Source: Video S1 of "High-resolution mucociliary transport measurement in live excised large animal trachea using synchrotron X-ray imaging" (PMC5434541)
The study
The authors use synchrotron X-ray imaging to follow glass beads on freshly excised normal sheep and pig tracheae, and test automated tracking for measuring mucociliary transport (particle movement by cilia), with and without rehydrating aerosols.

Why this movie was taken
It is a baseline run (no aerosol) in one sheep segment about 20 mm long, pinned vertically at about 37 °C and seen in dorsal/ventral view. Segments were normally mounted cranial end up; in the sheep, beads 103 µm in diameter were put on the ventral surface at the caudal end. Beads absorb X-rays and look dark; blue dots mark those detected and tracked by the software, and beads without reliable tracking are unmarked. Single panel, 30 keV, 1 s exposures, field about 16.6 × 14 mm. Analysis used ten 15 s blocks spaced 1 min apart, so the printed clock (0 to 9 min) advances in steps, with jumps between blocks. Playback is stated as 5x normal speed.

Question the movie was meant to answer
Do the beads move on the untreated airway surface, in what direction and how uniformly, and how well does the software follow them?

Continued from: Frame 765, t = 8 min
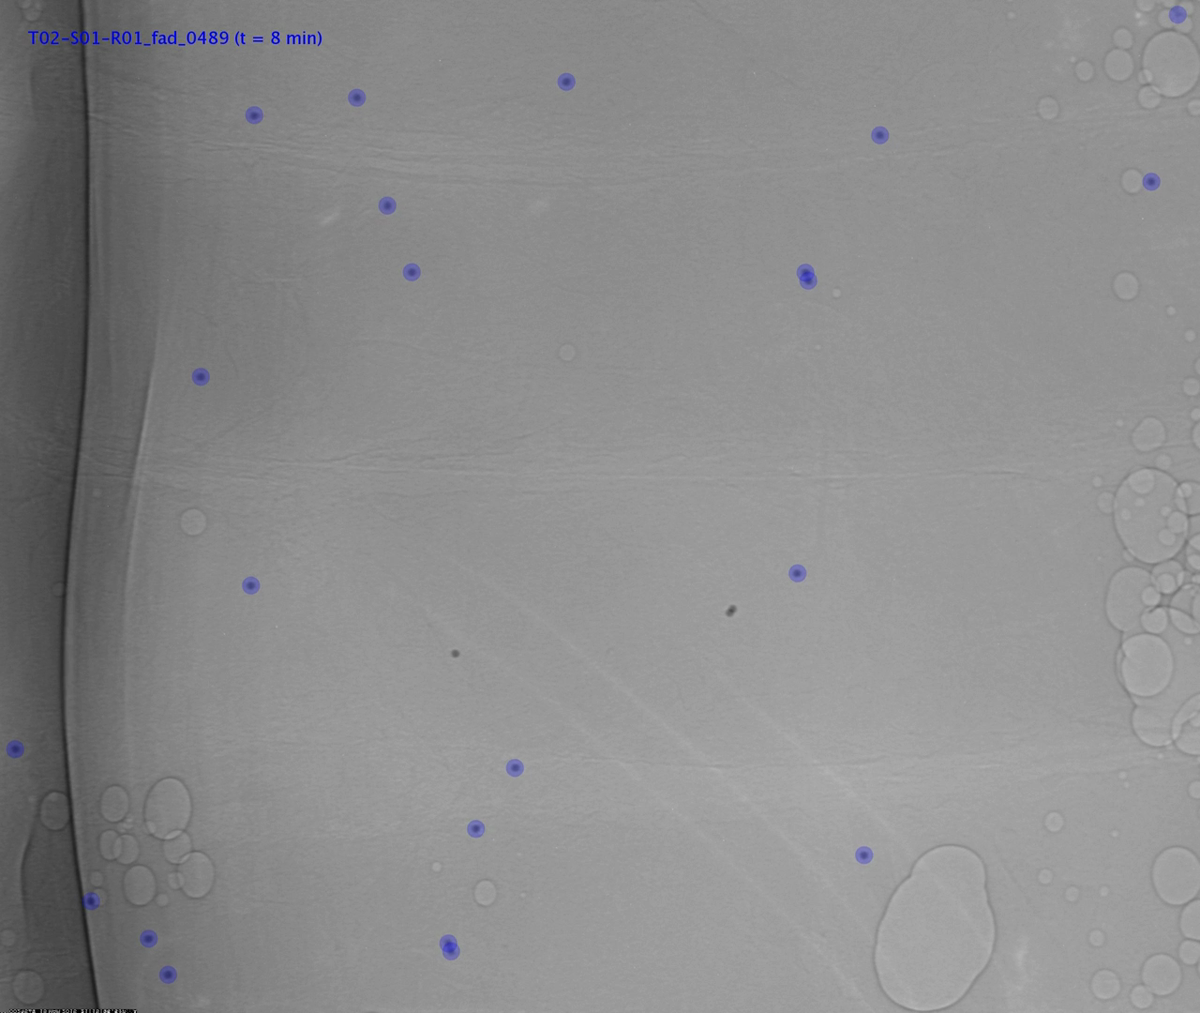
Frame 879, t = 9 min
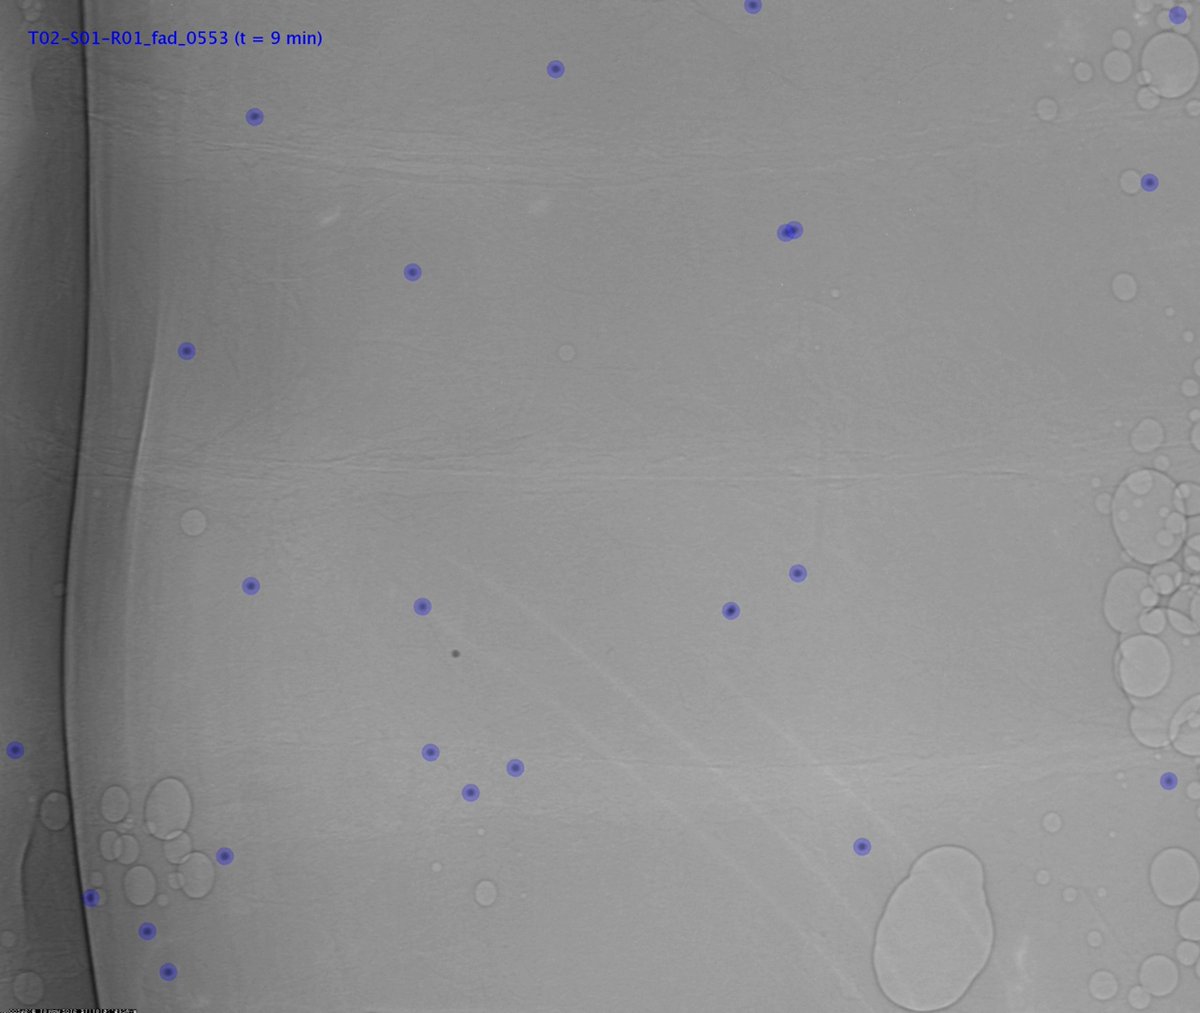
At nine minutes the lining still moves well-coupled beads at full pace, and fresh beads again arrive from the caudal end. If frame numbers count seconds, 64 passed. The close caudal pair has probably split in the recording gap: one member runs on at about 4 mm/min past a fixed bead 0.45 mm away, while the other now sits almost still, its coupling lost. Two new singles make about 2.3 mm/min near the tissue edge and nearly 5 near the opposite margin, so without aerosol the tissue has not obviously tired.

The shed pair was nearly motionless, then reached about 1.5 mm/min while swinging from lengthwise to crosswise within about 12 s. Probably one bead coupled to moving mucus before the other, giving a net torque.

A slow caudal straggler also picks up to about 1 mm/min, and a single near the exit slants strongly toward the visible tissue edge. Many others stay fixed. Twice in this interval every tracking mark vanishes for a single exposure, although all the beads stay visible and the moving ones keep going, so these are software failures and not pauses in transport. Tracking also regains a motionless pair, apparently as one mark, and misses another fixed bead.

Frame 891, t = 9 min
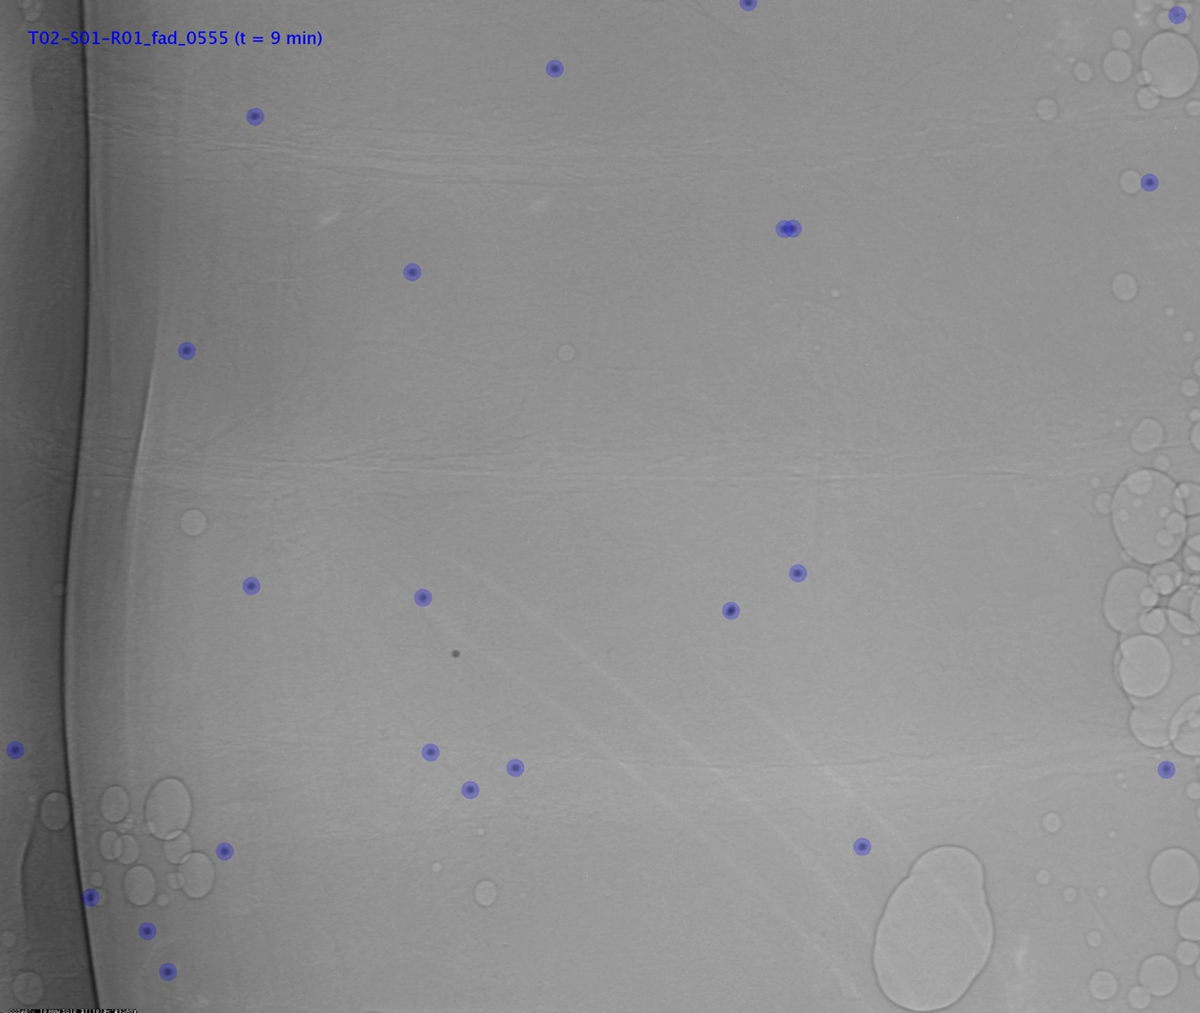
The lining is still transporting at its established pace as the clock reads nine minutes, with no sign of slowing over this short step. If frame numbers count seconds, only two passed. The caudal single near the margin opposite the visible tissue edge covers about 0.15 mm (4.5 mm/min), the bead freed from the caudal pair about 0.12 mm (3.5), and the single by the tissue-edge bubbles about 0.07 mm (2).

The shed pair finishes its turn to crosswise: its trailing member draws level while the other advances less, so uneven mucus drag probably still acts on it. The bead at the cranial exit keeps slanting toward the tissue edge, and the caudal straggler creeps near 1 mm/min.

Most remaining beads do not visibly move, though two seconds would hide very slow creep. They are probably the residue of poor mucus contact, since ciliary drive is evidently working beside some of them. One fixed bead stays untracked.

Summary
Ciliated cells drive overlying mucus toward the larynx, and beads move as well as they are held by that mucus. Cilia and mucus are not resolved, so both are inferred. At 0 min the surface carried a dense load of singles, clumps and strings, and well-coupled beads were already moving toward the presumed cranial end. From 1 to 2 min, flanking singles made about 3 to 5 mm/min, the main band about 2 and the caudal train about 1. At 3 min the caudal train sped up to about 3 mm/min. By 4 min lane speeds had converged, and most clumps had left the field by 5 to 7 min. At 8 to 9 min a few new arrivals still moved at about 2.3 to 5 mm/min, while about 17 of the 24 remaining beads stayed fixed or nearly so. Resolvable beads thus fell from about 240 to 24 without added aerosol, and the fastest beads did not slow obviously. Speeds assume that frame numbers count seconds; they advance by 60 per printed minute.

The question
Movement and direction are answered clearly: on the untreated surface, clumps and singles travel toward the presumed cranial end, many slanting toward the visible tissue edge (frames 0001, 0075, 0191 and 0315). Uniformity is also clear: transport is patchy, with fixed beads close to moving ones and speeds that differ by lane and time. Software performance is answered partly. Of the beads that can be resolved by eye or contrast, about 96 to 99% are marked through the first six minutes, and 80 to 85% in the sparse last two blocks. One fixed mid-field bead is unmarked in 108 of the 150 exposures (including 0075, 0315 and 0555), another is missed in 0191, and moving beads drop out occasionally. Every mark vanishes for one exposure in 0493 and again in 0545. Some marks on bubbles at the margin have no dark bead beneath them and are false. The overlay does not show whether the software's own speeds are accurate, and the run gives no aerosol comparison.

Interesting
1. Coupling switches on a single path. Beads stop, restart or pass fixed neighbours uncaptured, which suggests discontinuous mucus or tethers rather than failed cilia. In piglet trachea, mucus bundles move intermittently and seem anchored at several sites on the epithelium [PMC5596833]. I am confident of the behaviour here but not the cause; beads at different depths could mimic close passing. Stereo X-ray with labelled mucus and ciliary imaging would test it.

2. Load predicts speed only weakly. Up to 4 min, moving singles are somewhat faster than beads in groups (about 2.1 against 1.4 mm/min in the first block), but the slow groups also share slow regions, one large clump keeps up with fast singles, and the difference is gone by 5 to 6 min. Groups stretch, split and rotate, so mucus strands probably yield under uneven drag. I am moderately sure. Seeding clumps of known size, with and without a mucus-loosening agent, would test it.

3. The margin opposite the visible tissue edge creeps inward without the segment narrowing. From 0001 to 0555, bubbles there, the large caudal bubble and a fixed bead near them slide about 0.12 to 0.17 mm toward the midline, but tissue folds and the visible edge shift sideways by less than about 0.02 mm. Bubbles and folds also share a small caudal shift. Draining or drying surface liquid could carry the bubbles, or one wall could slide over the other in this projection. I am fairly unsure; markers fixed to each wall and humidity control would separate them.

